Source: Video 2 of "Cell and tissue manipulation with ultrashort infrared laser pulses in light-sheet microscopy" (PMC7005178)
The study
The authors build a light-sheet microscope (MuVi-SPIM) combined with a femtosecond infrared laser, and test it for ablation, cauterization and optogenetics in living Drosophila and zebrafish embryos.

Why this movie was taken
It tests laser targeting of one neuronal cell body lying close to other neurons, about 80 µm deep in the brain of a zebrafish 5 days post fertilization. Cyan is Synaptophysin-sfGFP, which labels neurons; its expression is patchy, so single neurons can be seen. Yellow is a red fluorescent protein driven by pu.1 (TagRFP in the methods, mCherry in the movie legend), which labels microglia, the brain's resident macrophages. The laser was applied before the first frame (880 mW average power, 5 exposures of 9 ms). There is one panel; the red arrowhead most likely marks the ablation spot. The printed clock (minutes, seconds) runs from 00:00, the first stack after ablation, to 55:30, about 1.5 min per distinct frame. Scale bar 10 µm.

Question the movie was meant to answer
After the laser is aimed at a single soma, what do the targeted cell, the neighbouring neurons and the microglia do over the following hour?

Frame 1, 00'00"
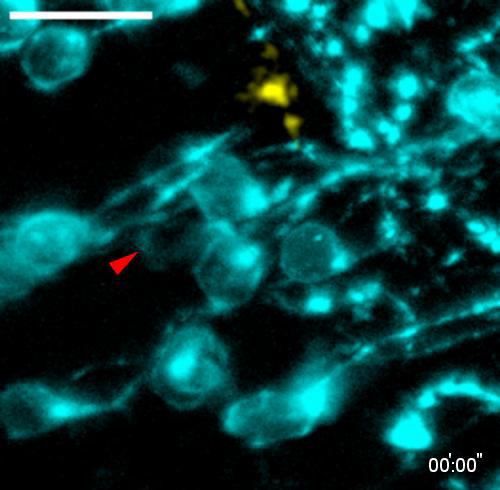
These are neurons in the larval zebrafish brain, with a resident macrophage close by. Synaptophysin is a synaptic vesicle membrane protein made in the soma and shipped down the axon. The sfGFP-tagged version therefore outlines cell bodies about 4–6 µm wide, often with one intense patch beside a dimmer nucleus, probably the Golgi. It also marks the neurites bundled between cells and bright puncta in the neuropil, probably vesicle clusters at presynaptic sites. Microglia normally survey such tissue with motile processes; injuries attract those processes, partly through ATP/ADP sensed by P2Y12 (PMC6685703), and in zebrafish spinal cord the microglia then engulf the debris (PMC4553390).

The experiment asks whether a femtosecond pulse can destroy one soma and spare cells touching it, and whether microglia respond. The pulses have already landed. At the arrowhead, only a faint, hollow remnant lies between brighter neurons, consistent with a ruptured cell that has lost its labelled contents. Bleaching or weak expression could look similar, and there is no pre-laser frame to compare. The adjacent somata keep smooth outlines and their bright patches, so any collateral damage is not yet evident. The pu.1-labelled microglia lies roughly 13 µm away, as a compact mass 2–3 µm across with a few separate pieces, none reaching the target. The mass is far smaller in section than a neuronal soma, so the imaged plane probably cuts only part of the cell, either an edge of its body or a thick process.

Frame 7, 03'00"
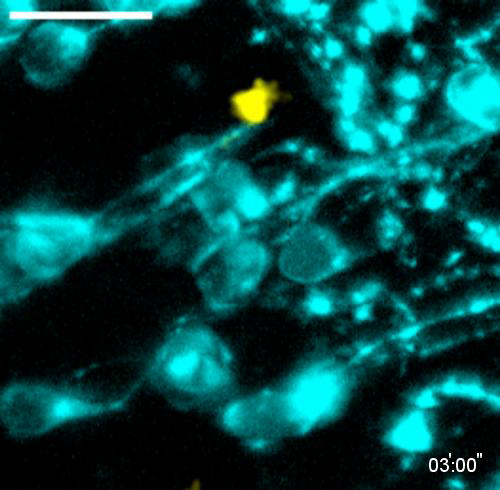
The microglia appears to be switching from surveying to directed movement toward the injured neuron. The part of it in this plane has already shifted about 0.9 µm by 1.5 min and another 0.8 µm by 3 min, closing the gap from about 12.6 to 11.1 µm while its section grows by more than half. The separate pieces on either side are still there at 1.5 min and gone at 3 min, when a faint pu.1-labelled streak runs along the neurite bundle on the target's side, still about 8 µm short. This fits a cell withdrawing processes elsewhere and extending one toward a damage signal, probably ATP or related nucleotides. More of the cell rising into the imaged plane could also explain some of the gain in signal.

The target's hollow fills by 1.5 min and its outline blurs into a weak haze, as expected if its membranes are breaking down and their labelled protein is redistributing. The nearest neighbour keeps its outline, although its bright patch shifts and then fades. Distant somata also change their internal pattern, so slight refocusing is likelier than injury.

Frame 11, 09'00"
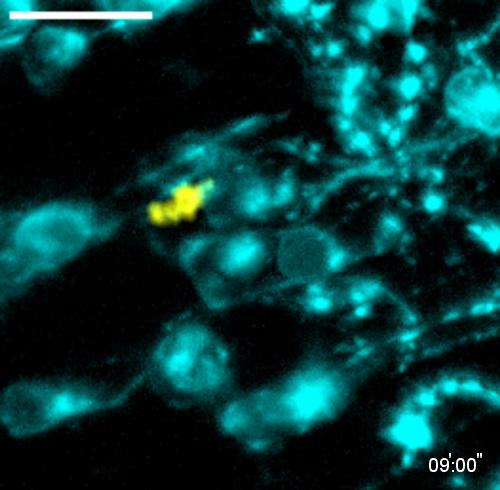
The microglia has now advanced to the injury. The part in this plane travels about 8.9 µm in 6 minutes, or 1.5 µm/min, and nearly all of that closes the distance to the target. This directness is better evidence for attraction than the speed, since motile zebrafish spinal microglia patrol at about 1.5 µm/min without injury and reach 2.7 µm/min after ablation (PMC4553390). The mass follows the neurite bundle, leaving a piece behind at 4.5 min that is mostly gone by 6 min. Small pu.1-labelled spots, probably process tips crossing the plane, border the target by 6 min, and the mass reaches the target's edge by 9 min. Its section stays well below that of a neuronal soma, so this may be a thick leading process, with the cell body out of view.

The target empties mainly between 3 and 6 min, leaving a dark cavity about 4–5 µm long while the microglial mass is still almost 7 µm away. Lysis and dispersal therefore probably removed most of its label before any engulfment. The overlap with Synaptophysin came while the microglia crossed labelled neurites, where one strand has faded, perhaps displaced or out of plane. The nearest neighbour's bright patch has returned, supporting refocusing rather than injury, and the other adjacent somata persist.

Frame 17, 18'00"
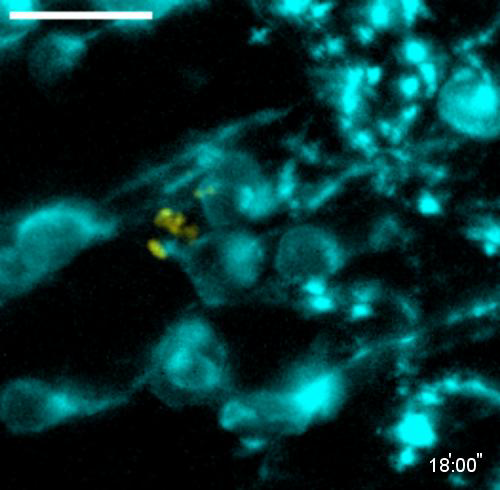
The microglia has stopped travelling and now occupies the space the target soma left. From 10.5 to 15 min its mass covers roughly two thirds of the dark cavity, and from 9 to 15 min it shifts only about 1.3 µm, as expected once a cell reaches the source of its attractant. At 16.5 min it abruptly breaks into smaller, dimmer pieces that still border the site at 18 min, probably because its bulk has left the plane; bleaching is unlikely, because other pu.1-labelled material is still bright.

The microglia may also be taking hold of labelled membrane. At 10.5 min a process touches a Synaptophysin-bright patch on the nearest neighbour's edge and withdraws. At 16.5 min one pu.1-labelled piece overlaps a bright Synaptophysin-labelled piece about 1.5 µm outward from that patch. By 18 min this piece is exposed beside the microglia, and the patch has lost about a third of its signal relative to a distant soma. It could be target debris pulled off the neighbour, or the neighbour being nibbled, as microglia do to axons in frog tadpoles (PMC7963485). A focal shift revealing a separate neurite is equally possible, since the neighbour's main bright patch again fades and returns.

The other pu.1-labelled material, probably a second microglia, comes and goes about 20 µm away, with fine spots over a neighbouring soma at 16.5 min; recruitment is unproven. Adjacent somata keep their outlines.

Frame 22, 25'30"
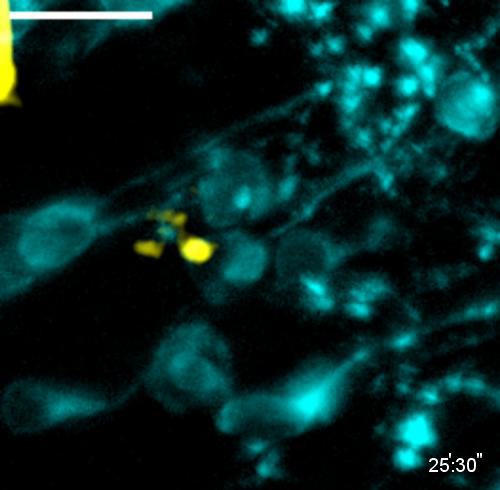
The microglia now appears to be handling the small Synaptophysin-labelled piece at the injury, opening and closing around it. Its bright mass returns at 19.5 min, supporting the idea that it had moved out of plane, with the piece at its edge about 1 µm further from the nearest neighbour. At 21 min the microglia forms one rounded mass that overlaps the piece completely. By 22.5 min it has split into lobes bordering the fragment, now seen to be about 1–2 µm wide. The lobes close over it at 24 min, with the two signals overlapping, and part again at 25.5 min with the fragment still between them. This is the best hint of engulfment so far, probably a phagocytic cup driven by actin, but the fragment could be a neurite passing through the site, and uptake is incomplete at best.

A large, bright pu.1-labelled cell appears about 15 µm away at 25.5 min, probably another microglia arriving from outside the field or another depth; recruitment is unproven. The nearest neighbour persists but looks dimmer and smaller. The whole field dims by nearly a third in this one step, which favours a shift in focus or illumination over injury, and is too abrupt for bleaching.

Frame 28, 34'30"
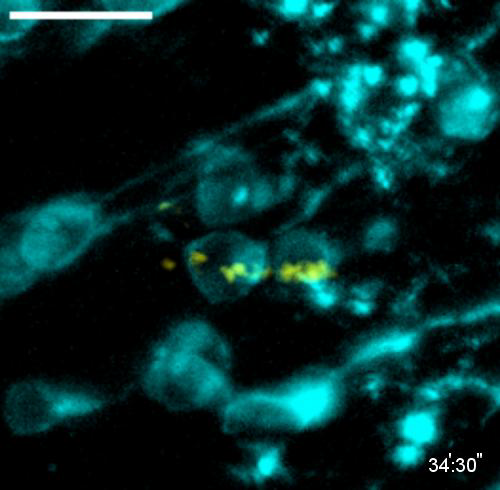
The microglia covers and uncovers the fragment again and then touches neighbouring neurons, and it has not visibly eaten any of them. Almost all of its label leaves the plane at 27 min and exposes the fragment, so much of its movement is through depth. Its pieces gather over the fragment at 28.5–30 min, but by 31.5 min a compact mass has rounded up against the nearest neighbour, trailing a thin process, and the Synaptophysin-labelled piece is exposed where it was. The piece is still faintly there at 34.5 min. This does not rule out phagocytic cups, because zebrafish microglia abort about 40% of theirs without uptake (PMC9674339). A neurite stub touched in passing would also fit.

Between 33 and 34.5 min the compact mass is replaced by a granular pu.1-labelled strip about 8–10 µm long across the nearest neighbour and the next soma. Probably a thin process swept over their surfaces while the mass left the plane; another microglia's process is possible.

Both somata keep their outlines, arguing against engulfment. The nearest neighbour regained its full, hollow profile by 27 min, so its earlier shrinkage was focal. The large second microglia was gone by 27 min, so its visit gives no evidence of lasting recruitment.

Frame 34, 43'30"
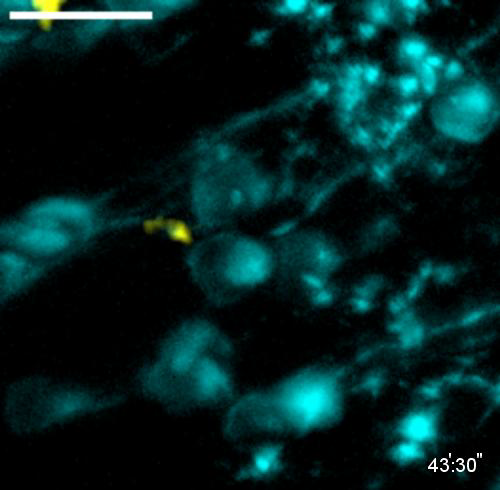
The microglia stays at the injury, alternating between the small fragment and the nearest neuron. The strip across the two somata is gone by 36 min and both outlines remain intact, supporting a brief surface contact. Instead, pu.1-labelled lobes spanning about 5 µm surround the Synaptophysin-labelled fragment. They gather into a compact mass by 37.5 min, but the fragment already shows at the side of this mass and stays visible at 39–40.5 min, so this enclosure did not end in visible uptake.

The mass then elongates beside the fragment, and at 40.5 min a thin process reaches onto the nearest neighbour, leaving a faint spot there at 42 min. The fragment is almost undetectable at 42 min although the main mass does not cover it, so it has probably drifted out of focus. By 43.5 min a slimmer, curved microglial piece lies where it was, with slight signal overlap; engulfment, or simple overlap in depth, could explain this.

Another pu.1-labelled cell has appeared about 17 µm away, without evidence of approach. The whole field looks softer and roughly a quarter dimmer at 43.5 min, favouring a focal shift over delayed injury.

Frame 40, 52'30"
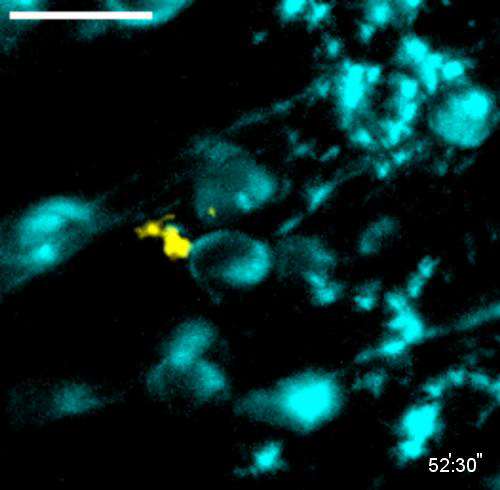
The microglia remains at the injury, still revisiting the same fragment without clearly swallowing it. By 45 min its main mass has shifted against the nearest neighbour, with a thin process over that soma's edge, and the Synaptophysin-labelled piece is exposed again with much of its brightness restored. The overlap at 43.5 min was therefore probably contact or overlap in depth. The microglia covers the fragment at 49.5 min, with the label still detectable inside the overlap, opens into a ring of lobes around it at 51 min, and is compact at 52.5 min with some label at its rim. This looks like repeated actin-driven cupping or probing, with uptake still unproven.

At 48 min, a pu.1-labelled strip about 9 µm long lies across the nearest neighbour and the next soma, and is gone by 49.5 min. It is the largest pu.1-labelled area in the plane so far, while pieces stay at the injury and a separate round piece appears beyond the strip, so a second microglia may be contributing.

Both contacted somata persist. The nearest neighbour again shows a crisp, hollow profile at 52.5 min, arguing against its engulfment or delayed lysis.

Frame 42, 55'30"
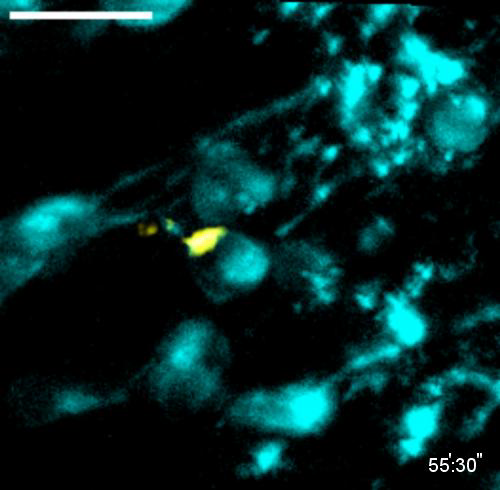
The microglia is still working over the injury as the recording ends, and its mass has moved about 2 µm onto the nearest neuron. At 54 min its lobes have merged into a spindle about 5 µm long, whose front overlaps that soma's rim, and the Synaptophysin-labelled fragment is already exposed beside it. The last covering therefore did not end in visible uptake. By 55.5 min the mass has contracted to about 3 µm over the rim, leaving two faint pu.1-labelled spots behind, one touching the fragment, probably trailing processes. Synaptophysin within the contracted mass is somewhat brighter than the rim was at 54 min. It could be internalized label, but the neuron's rim lying above or below, refocused, explains it as well.

The contacted neuron persists. Its hollow profile now looks filled and its far edge dimmer, but distant somata and neurites also change, favouring refocusing over injury.

Over the hour, the evidence supports loss of the target, survival of adjacent somata and rapid, sustained microglial attraction; clearance by phagocytosis remains unproven.

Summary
The laser appears to have destroyed one neuron, and pu.1-labelled microglial material quickly occupied its place. At 00:00 the target is a faint, hollow remnant. Its Synaptophysin signal blurs by 3 min and empties mainly between 3 and 6 min, leaving a dark cavity, consistent with lysis and loss of contents.

The microglial material, first about 13 µm away, starts toward the target by 1.5–3 min and reaches its edge by 9 min, moving almost straight at about 1.5 µm/min. From 10.5 to 15 min it lies across roughly two thirds of the cavity. This fits attraction to a damage signal, probably nucleotides, which are not imaged. In this plane the mass covers at most about half the area of a neuronal soma, so it is probably part of a larger cell, perhaps a thick process.

From 9 to 55.5 min microglial material stays at the site, apart from 27 min when almost all of it leaves the plane. A small labelled piece appears beside the nearest neuron at 16.5–18 min. The microglia repeatedly covers and uncovers it up to 55.5 min, and touches that neuron. A strip crosses two neighbouring somata at 34.5 and 48 min. Adjacent neurons remain in place throughout.

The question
The movie answers this partly. Loss of the target is likely (00:00–06:00), but without a pre-laser frame, an initially weak cell cannot be excluded. Survival of neighbours is the best-supported result: adjacent somata are recognizable from 00:00 to 55:30, and changes in their internal pattern also occur in distant cells, favouring refocusing. Persistence for an hour does not prove normal function or exclude later death.

Microglial attraction is well supported (01:30–09:00), more by the straight path than by the speed, which matches motile surveying microglia in zebrafish spinal cord (PMC4553390). Continued presence is also clear (25:30, 43:30, 55:30), though from one event with no unablated control. The authors' legend says that a single microglia engulfs the ablated neuron. This plane shows occupation of its space and repeated cupping, but not uptake: the candidate fragment is still exposed at 54:00–55:30. Engulfment at another depth remains possible. Lasting recruitment of a second microglia is unproven.

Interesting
First, the labelled fragment has a history. A bright patch on the nearest neuron's edge, touched at 10:30, fades as a separate piece appears under a microglial lobe at 16:30. It may be target debris pulled free, or a nibble of the neighbour, as microglia take from axons in frog tadpoles (PMC7963485). It then survives repeated covering, like the roughly 40% of phagocytic cups that zebrafish microglia abort (PMC9674339). A neurite from the neuron on the far side of the target also points toward it, so it could be a living neurite tip that is spared. Confidence is low. Full image stacks and sparse membrane labelling would show its continuity; an annexin V reporter and a phagosome marker would test for eat-me signals and uptake.

Second, the target loses most of its label by 6 min, when the microglial mass is still almost 7 µm away and only tiny spots border the site, so lysis probably removed it without phagocytosis. Confidence is moderate. Pre-laser imaging, a membrane-integrity dye and ablation in pu.1-depleted larvae would test this.

Third, microglial material repeatedly touches surviving somata, especially the nearest. In other work, microglial processes form somatic junctions, dependent on P2Y12, that monitor neurons (reviewed in PMC12782555), and this could be similar. Contact is moderately certain; its function is a guess. Fast volumetric imaging with calcium reporters, with and without P2Y12 function and at unablated sites, could distinguish monitoring from chance crowding.

